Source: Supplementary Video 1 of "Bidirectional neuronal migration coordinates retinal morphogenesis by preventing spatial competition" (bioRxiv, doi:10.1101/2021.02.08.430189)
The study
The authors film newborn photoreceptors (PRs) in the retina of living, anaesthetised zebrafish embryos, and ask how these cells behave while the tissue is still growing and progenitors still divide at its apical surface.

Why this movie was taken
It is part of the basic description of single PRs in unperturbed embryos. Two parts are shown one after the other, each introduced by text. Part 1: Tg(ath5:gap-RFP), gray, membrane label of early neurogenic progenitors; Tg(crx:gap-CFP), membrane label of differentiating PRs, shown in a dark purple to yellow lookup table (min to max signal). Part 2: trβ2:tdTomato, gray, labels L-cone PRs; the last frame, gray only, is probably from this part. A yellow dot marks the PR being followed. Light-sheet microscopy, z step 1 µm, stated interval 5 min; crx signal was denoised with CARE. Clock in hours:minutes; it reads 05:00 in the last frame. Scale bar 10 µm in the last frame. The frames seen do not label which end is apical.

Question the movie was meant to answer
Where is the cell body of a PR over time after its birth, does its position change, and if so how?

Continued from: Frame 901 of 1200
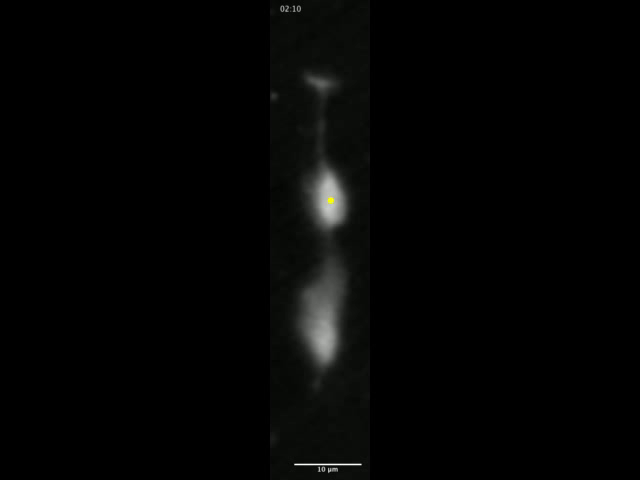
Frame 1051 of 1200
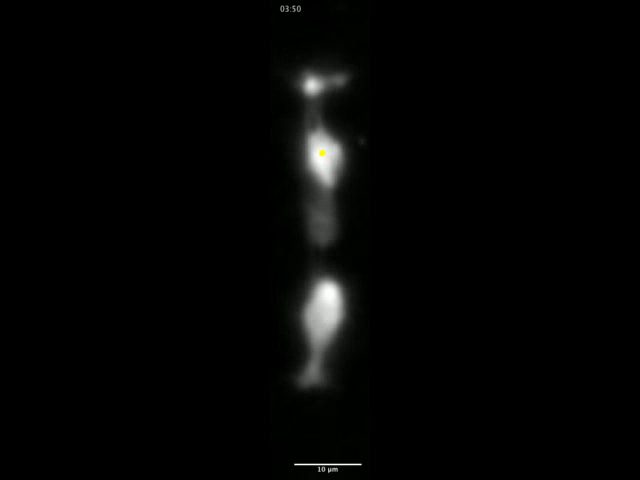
The L-cone precursor makes a second apical burst, then stalls short of the surface. Relative to its endfoot, its soma rises about 2 µm by 02:25 and slips back as far by 02:40. It then climbs from about 18 to 12 µm by 03:00, some 5 µm of it between 02:45 and 02:55, and holds near 10 µm until 03:50. The backslide and stall resemble Part 1 and suggest a cell moving through a crowded path, probably by actomyosin contraction or apical pull, though neither is tested. Its apical process shortens as the soma climbs, so anchorage persists.

The deep mass I treated as one sister looks like at least two overlapping cells by 02:40. A dim body later lies between it and the precursor, ending near 20 µm deep; it may be a third trβ2-positive cell moving apically, or a broadened process. The bright deep cell stays near 34 µm and keeps a basal process with a spreading foot, so its return is unproven. By 03:50 the endfoot has two knobs, possibly two cells' attachments bundled together.

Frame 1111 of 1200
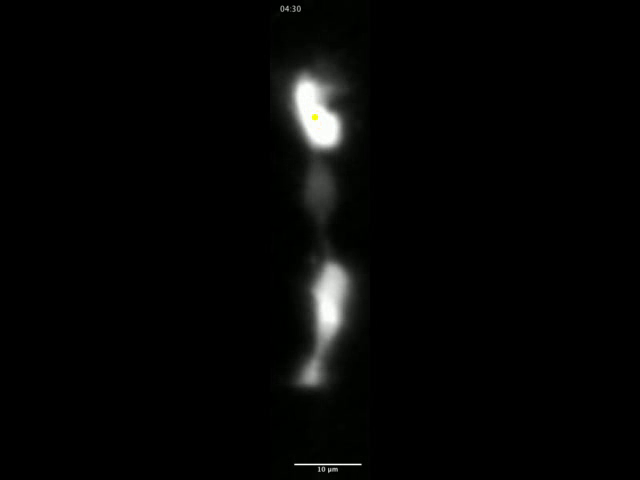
The L-cone precursor breaks its stall and carries its soma almost to the apical surface. The soma slips back about 2.5 µm at 03:55, recovers by 04:00 and stays near 10 µm deep until 04:15. Its process then thickens, its front bends into this path by 04:20, and by 04:30 the cell fills the former neck as its rear lifts over 3 µm. The soma centre is now about 5 µm deep. As in Part 1's final step, front entry followed by rear lifting fits a squeeze past unlabelled neighbours, probably aided by rear contraction. Bright tdTomato may partly reflect compaction.

The dim body also shifts apically, becoming a spindle with a thin basal tail by 04:30. This favours a third trβ2-positive cell, although a swelling in the deep cell's process remains possible.

The deep cell stretches about 2 to 3 µm apically but keeps its basal foot fixed, so it may be preparing to return, while its soma gains little depth.

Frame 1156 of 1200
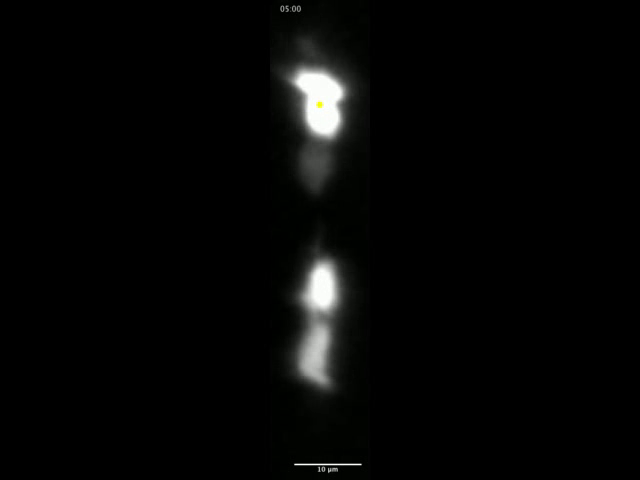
The L-cone precursor does not glide into place: its soma slips back once more, then climbs to the apical surface. By 04:45 its rear has dropped about 1 µm and its soma is joined to a bright apical lobe only by a narrow neck. The neck reopens by 04:55 and the rear has lifted nearly 3 µm by 05:00, which argues against cytokinesis. Probably the nucleus is held at a constriction while cytoplasm fills the apical end, although the lobe could partly be another trβ2-positive cell. My reading of near-arrival at 04:30 was early; the two-way trip now ends close to the surface.

The dim body follows, rising about 3 µm, which favours another trβ2-positive cell returning.

The deep mass resolves into two bodies by 04:50, a compact brighter one above a dimmer column. The basal foot I gave the bright cell therefore probably belongs to the lower one. Overlapping cells separating is likelier than a division, as two cells were suspected earlier. Neither shows a clear return by 05:00.

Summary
Photoreceptors (PRs) in this growing retina do not stay where they begin. They send their somata basally and then bring them back, while a process appears to stay anchored apically. In Part 1, the ath5-positive PR starts beside a presumed sister at 00:00 and sinks to about 45 µm by 02:45. It pauses, turns around near 03:25 and reaches about 15 µm by 04:35. After repeated stalls and reshaping, it settles about 5 µm below the surface by 06:15. Crx:gap-CFP first becomes faintly visible at 03:30, while the soma is still about 37 µm deep, and then strengthens. In Part 2, the trβ2-positive L-cone precursor sinks to only about 25 µm by 01:35, turns after 01:55 with a rapid step of 7 to 8 µm between 02:00 and 02:05, stalls near 10 µm and ends close to the surface by 05:00.

Unequal movement of neighbours argues against bulk flow and fits active transport, though crowding may shape the path. Microtubule-driven descent and actomyosin-driven return remain guesses, since neither is labelled.

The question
The PR soma changes position in both directions: it starts apically, travels basally, pauses and returns apically. The movie answers this clearly for the two followed cells. In Part 1, frames 40 to 349 show descent and rest, frame 370 (03:40) the return, frame 505 (05:10) the near-surface stall and frame 625 the arrival. In Part 2, frames 745 to 901 show descent and reversal, and frames 1051 to 1156 the return.

It answers only partly for PRs generally, because two cells cannot establish typical depth or timing. Birth itself is not seen, apical is inferred, and mechanism and function are untested.

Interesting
1. The return is halting: steps of 5 to 8 µm within 5 to 10 min alternate with stalls at about 10 to 15 µm deep, where somata deform and can slip back. Crowded neighbours may constrict the nucleus while rear contraction helps it through. I am confident of the bursts and stalls, less so of the cause. Nuclear and myosin reporters, local laser ablation and reduced crowding would test it.

2. Visible crx reporter appears in the first step of the Part 1 reversal. Differentiation might trigger return, but reporter lag makes this weak evidence. A faster knock-in crx reporter, with PR-specific crx loss or early expression, could show whether reversal timing depends on it.

3. Presumed sisters part ways: in both parts one stays deep as the other returns. In Part 1 the deep cell may be a ganglion cell; in Part 2 it may be a later-returning cone. I am moderately sure of the separation, but unsure of kinship because cells overlap. Sparse clonal labelling from mitosis, longer imaging and fate markers would resolve this.

